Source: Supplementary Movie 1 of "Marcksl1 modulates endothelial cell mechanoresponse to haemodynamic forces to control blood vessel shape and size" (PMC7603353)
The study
The authors ask whether and how the actin cytoskeleton of endothelial cells, the cells that line blood vessels, affects vessel formation in living zebrafish embryos. They focus on Marcksl1, an actin-bundling protein with two zebrafish paralogues, marcksl1a and marcksl1b, and change its level up or down.

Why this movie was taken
It belongs to the loss-of-function part. Two panels show trunk vessels, including intersegmental vessels (ISVs) and the dorsal longitudinal anastomotic vessel (DLAV): top, wildtype; bottom, marcksl1a rk23; marcksl1b rk24 double mutant (frameshift alleles, considered null). Both carry the endothelial reporters Lifeact-EGFP (actin) and ras-mCherry (membrane), presumably shown in green and magenta; the colours are not stated for this movie. The clock reads hours:minutes post fertilization, from 24:00 to 36:00; 121 frames fit one about every 6 min. Spinning disc confocal. Scale bar 50 µm.

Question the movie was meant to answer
How do the ISVs and DLAV form in wildtype and double mutant embryos over this period, and do the two differ in any way?

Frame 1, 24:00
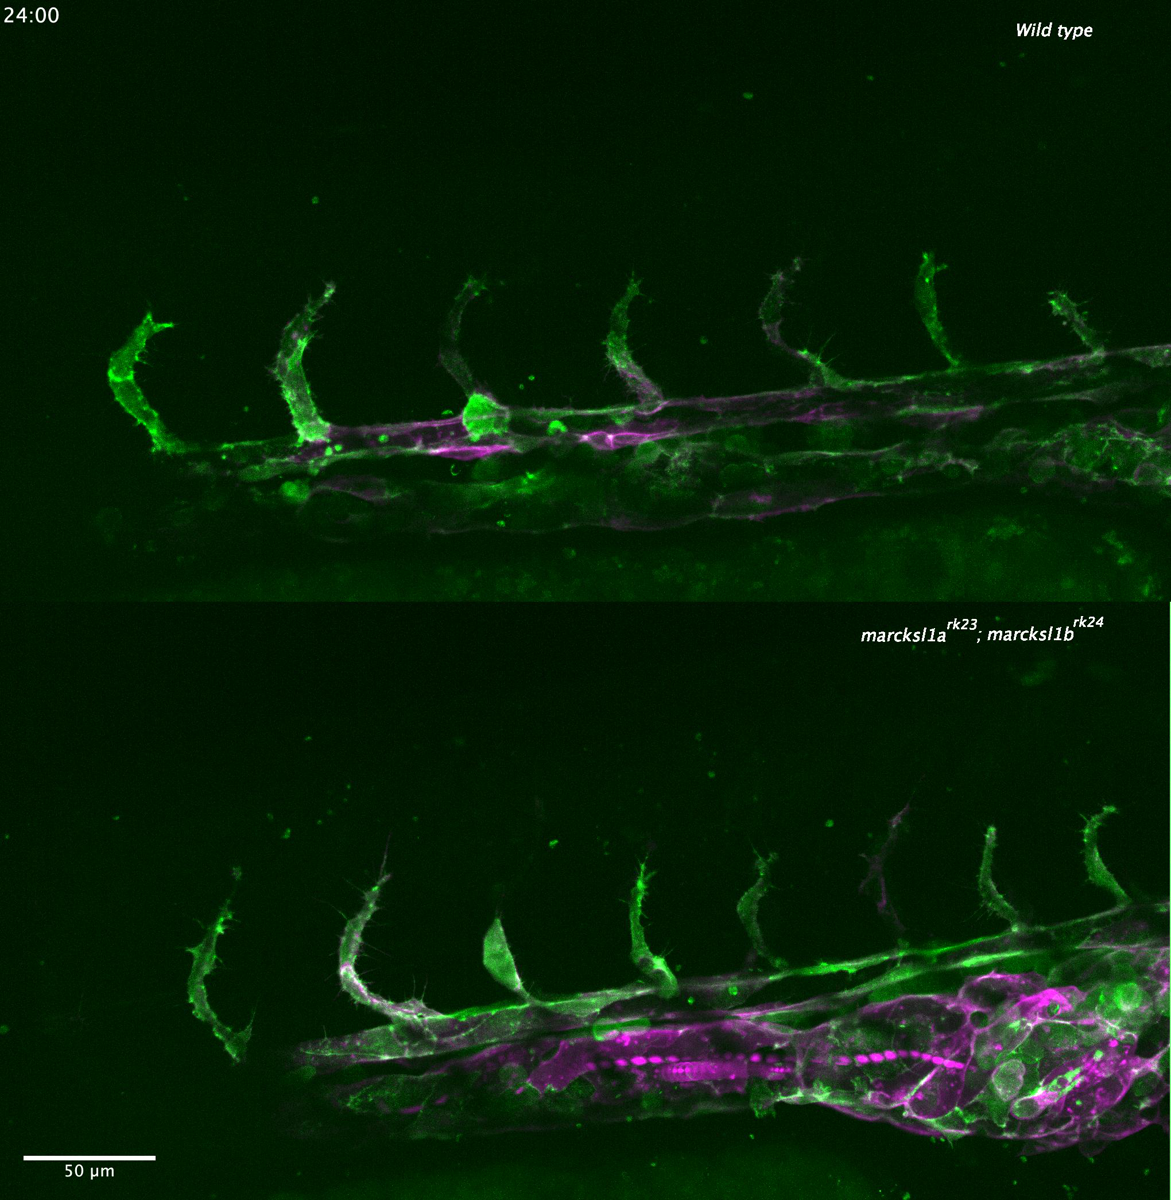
Intersegmental vessels (ISVs) are built by endothelial cells that leave the dorsal aorta and climb between the somites. A tip cell leads with actin-rich filopodia, stalk cells follow, and neighbouring tips later join dorsally as the DLAV. In other zebrafish work, blood pressure then helps open lumens, while cortical actin resists membrane deformation. Marcksl1 bundles actin, so losing both paralogues could alter filopodia, migration, cell shape or lumen diameter. Lifeact-EGFP reports endothelial actin and ras-mCherry the membrane.

At 24:00 both embryos are in the sprouting phase: separate ISV sprouts, many about 50 µm tall, stand above the aorta, with no DLAV and no clear sprout lumen. Fine filopodia project from tips and flanks in both genotypes, so mutant cells can still make them. A rounded, actin-bright cell at one wildtype ISV base and a smooth, swollen mutant sprout cell are probably preparing to divide. Inside the mutant vein, rows of evenly spaced ras-mCherry spots are probably cells carried along while the stack was recorded, so blood already moves in this embryo. Sprout heights overlap, and the mutant field, which contains more caudal plexus, probably lies slightly further back.

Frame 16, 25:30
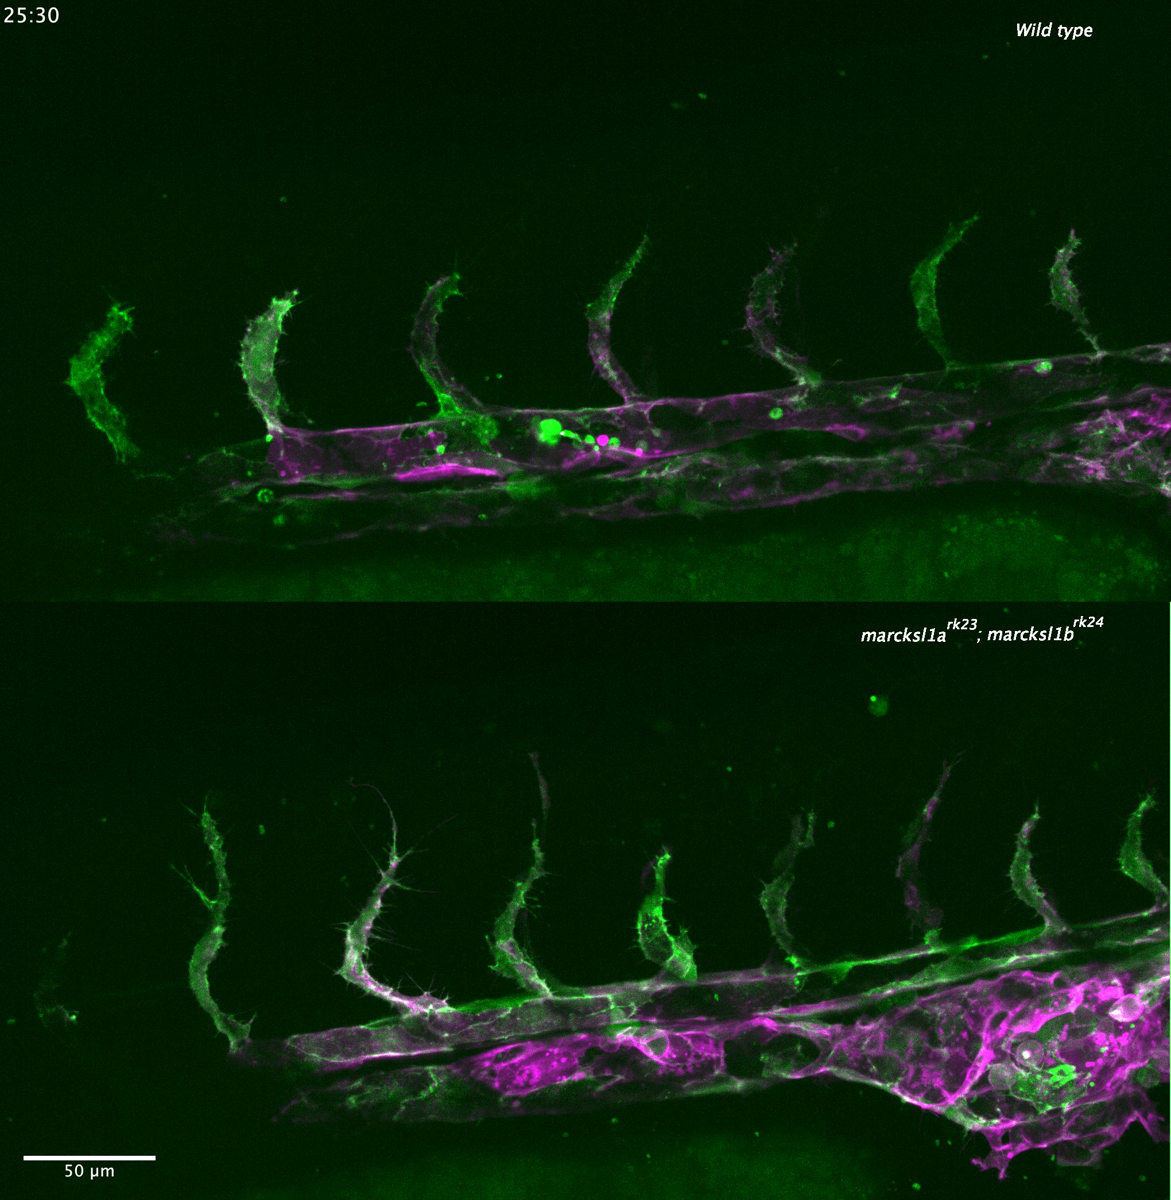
Endothelial cells are still migrating dorsally in both embryos. Most ISVs are taller by 25:30, but neighbouring tips remain separate and no DLAV has begun. The mutant advances at least as far as wildtype: several tips extend thin leading processes, one sprout bears a filopodia-rich side branch, and a faint new sprout appears anteriorly. Marcksl1 is therefore not required for tip protrusion or invasion here.

The smooth mutant cell regains a protrusive outline by 24:06, and the rounded wildtype cell respreads from 24:18 to 24:30, its lower part becoming an actin-dotted patch on the aortic wall. This fits mitotic rounding and respreading, although daughters are not resolved.

From 24:12 rounded bodies of varied size, carrying either reporter, gather within the outline of the wildtype aorta behind that cell. They may be dying endothelial fragments or lodged blood cells. The same aorta shows a broader, better-outlined wall, probably because its lumen is opening, though embryo position could contribute. In one short mutant ISV, actin outlines rounded dark pockets about 9 µm wide, possibly nuclei, early lumen or vacuoles.

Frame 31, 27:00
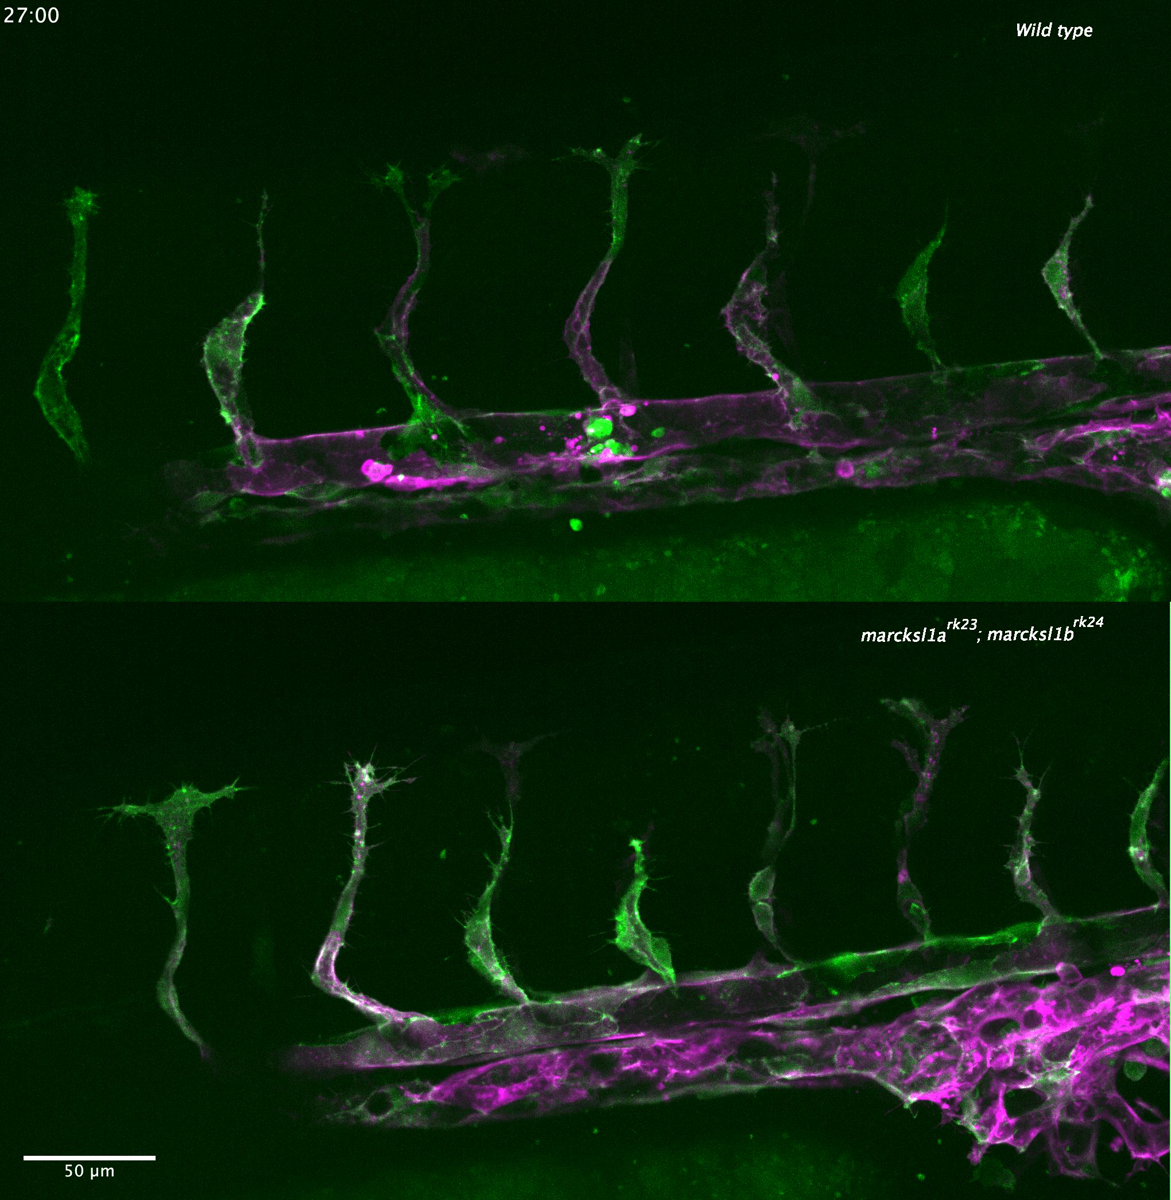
Leading endothelial cells have reached the dorsal level of the trunk and are turning from upward migration to lateral spreading, the step that precedes DLAV assembly. In wildtype, two tips spread into forked or T-shaped fronts by about 26:48. In the mutant, one sprout spreads by 26:12 and reaches toward both neighbours by 27:00, while others fork. No continuous DLAV is visible. Mutant cells make these protrusions at least as early, but differences in stage or axial position could explain the timing.

The mutant cell with the thin leading process moved membrane-rich material into it by 25:48; the process then thickened and gained a filopodial crown, consistent with a cell body following its protrusion.

An early lumen probably opens in wildtype: one central ISV shows smooth paired walls along its lower half from 25:48 to 27:00, and its anterior neighbour does so less clearly. A shorter stretch appears at the bend of an anterior mutant ISV by 27:00. The short mutant ISV's pockets did not persist, weakening a lumen reading there. Near the wildtype aorta the rounded bodies enlarge into a cluster with small membrane-rich granules, as in a fragmenting cell. The mutant's caudal venous endothelium is opening into a mesh.

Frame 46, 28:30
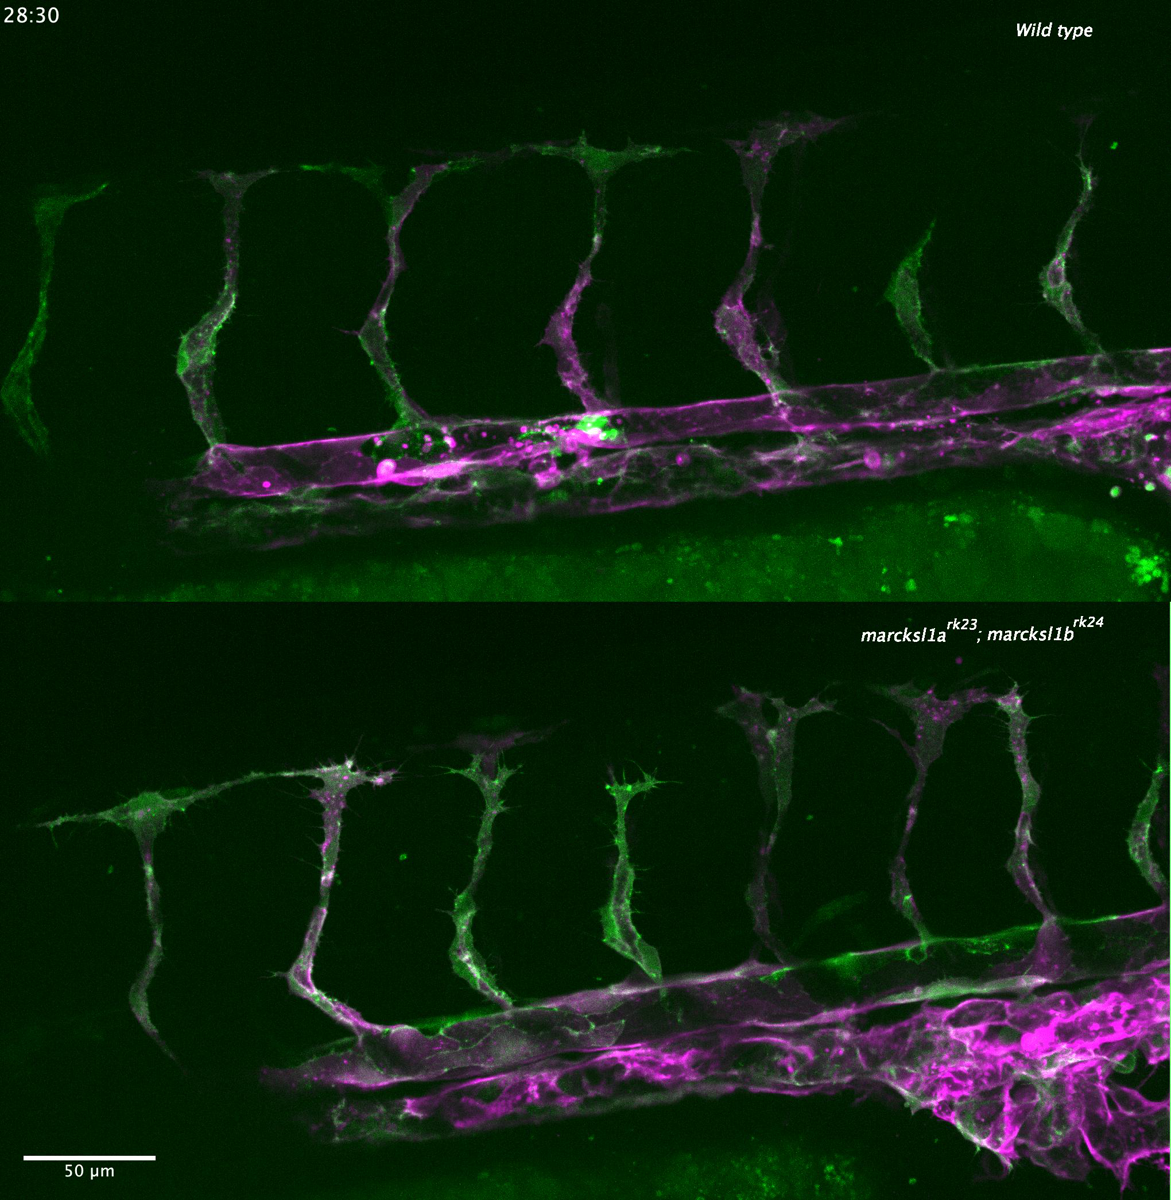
DLAV assembly has begun in the mutant: laterally spreading tip cells now contact their neighbours, turning separate sprouts into arches. Two posterior mutant ISVs join at about 27:36-27:42, and the most anterior visible ISV sends a long process that reaches its neighbour between 27:48 and 28:06. Endothelial cells can therefore find and contact partners without Marcksl1a and Marcksl1b. In wildtype, one central tip's arm overlaps a faint membrane-rich strand from about 27:30, but that strand probably belongs to the other side's DLAV, and the nearer neighbour's arm still ends short of it at 28:30. Contact probably allows cadherin-based junctions to form, but neither reporter shows junctions directly.

Sprouts also proliferate. The most posterior wildtype ISV cell rounds up and cleaves at 27:18, leaving two daughters with an actin-rich boundary. The tip joined by the long mutant process brightens and smooths at 28:00-28:06, then respreads by 28:12, probably another mitosis.

The central wildtype ISV loses its paired walls and becomes irregular by 28:12-28:30, so early lumens may close again in wildtype too. The short mutant ISV is still climbing and has just formed a broad filopodial front, while one wildtype sprout has hardly advanced. A speckled ras-mCherry body wandering past the mutant tips is possibly a macrophage carrying debris.

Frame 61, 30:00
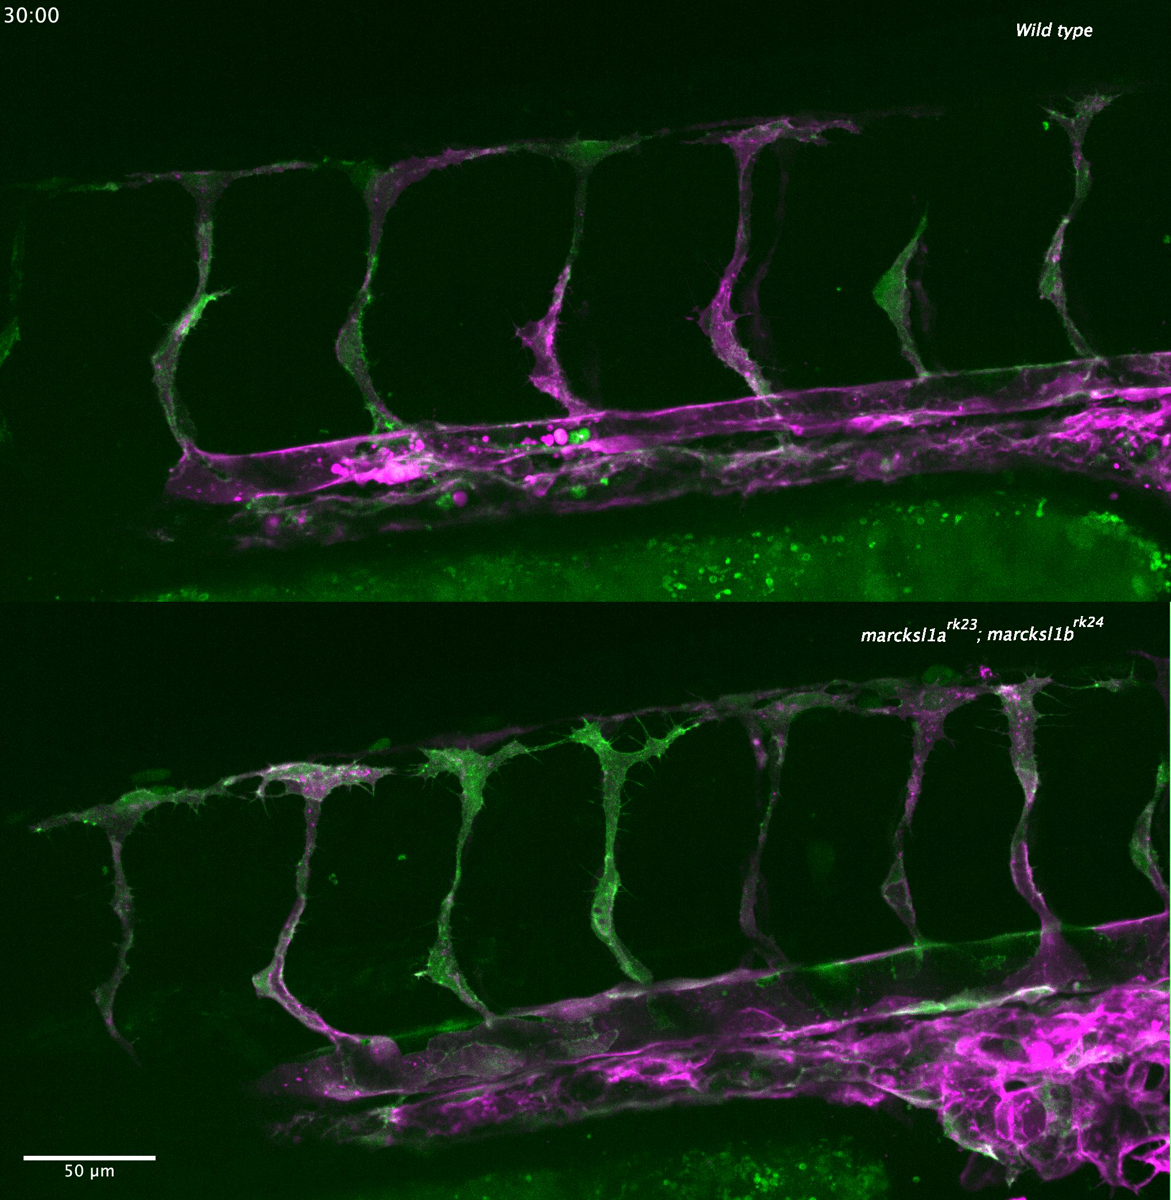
The DLAV is now being stitched together from segment to segment, as leading endothelial cells extend arms along the trunk and contact their neighbours. In wildtype, the arms of two central ISVs meet at about 29:00-29:12, and the joined arches form an almost continuous strand there. In the mutant, the short ISV catches up: its tip grows long filopodia by about 28:48, splits into a broad fork by 29:30 and reaches a neighbour by about 29:48. Endothelial cells can therefore complete late invasion and branching without either paralogue. One wildtype sprout pushes up a thin process between 29:06 and 29:42 but withdraws it by 30:00 as its cell smooths; another finally spreads its tip. A fainter strand behind the mutant row is probably the other side's DLAV, so some apparent joins may be overlap.

The wildtype rounded bodies, present along the aorta since 24:12, scatter into smaller pieces, and some lie near the vein. They are probably endothelial fragments or debris-filled phagocytes; emerging blood cells are less likely given their varied sizes.

Mutant lumens become clearer: the second most anterior ISV has paired walls around its bend, and the second ISV from the posterior edge opens along its lower half by 30:00.

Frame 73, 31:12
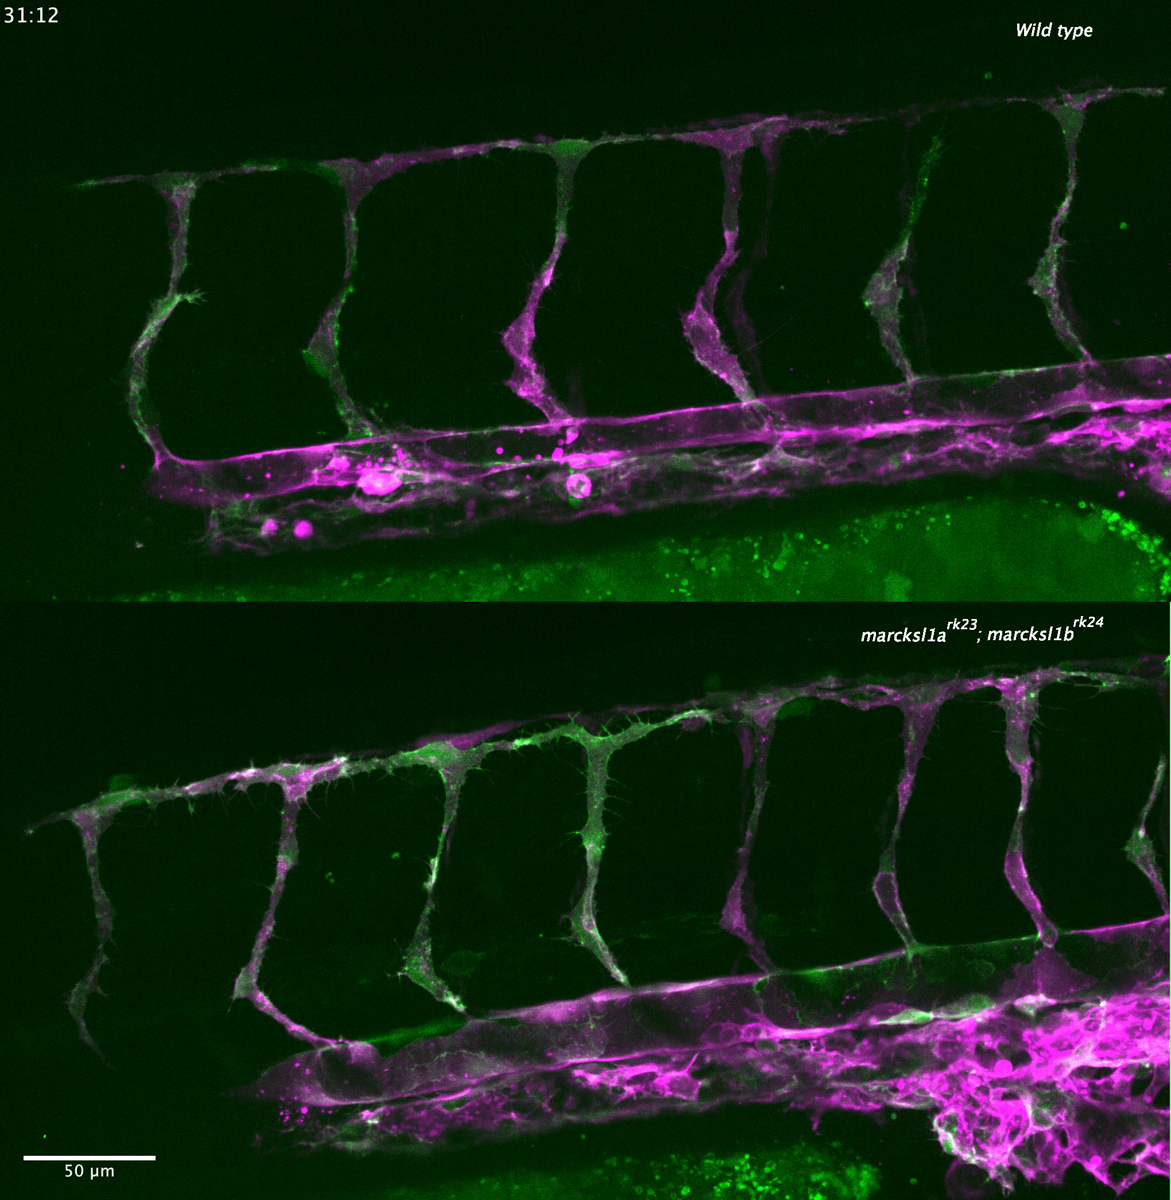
The stalled wildtype sprout resumes climbing by dividing. Its swollen cell has lost most protrusions by 30:00 and is cleft by 30:06 into upper and lower halves, with an actin- and membrane-rich boundary that persists until about 30:36. From 30:12-30:18 the upper part, probably the upper daughter, sends up a thin Lifeact-rich process that advances roughly 30 µm to just short of the DLAV by 31:12, while the lower daughter stays near the bend. In other zebrafish work, tip cells also round, furrow and pinch in two within sprouts (PMC4610218).

Elsewhere DLAV assembly shifts from reaching to consolidation, as endothelial cells turn T-shaped fronts into a shared strand. The previously short mutant ISV extends arms toward both neighbours, making the DLAV look nearly continuous, although overlap with the far side remains possible. Filopodia persist, so connecting has not silenced protrusion.

Mutant lumens are unstable: the second ISV from the posterior edge is open at 30:36 and thin by 31:00-31:12, when the second most anterior ISV has also narrowed. In wildtype, filopodia bristle beside an anterior ISV base from about 30:24, perhaps an early venous sprout. Lifeact-EGFP-positive bodies largely disappear while ras-mCherry ones persist, and a ring-shaped body about 10 µm wide appears near the vein by 30:48; phagocytosis could explain both.

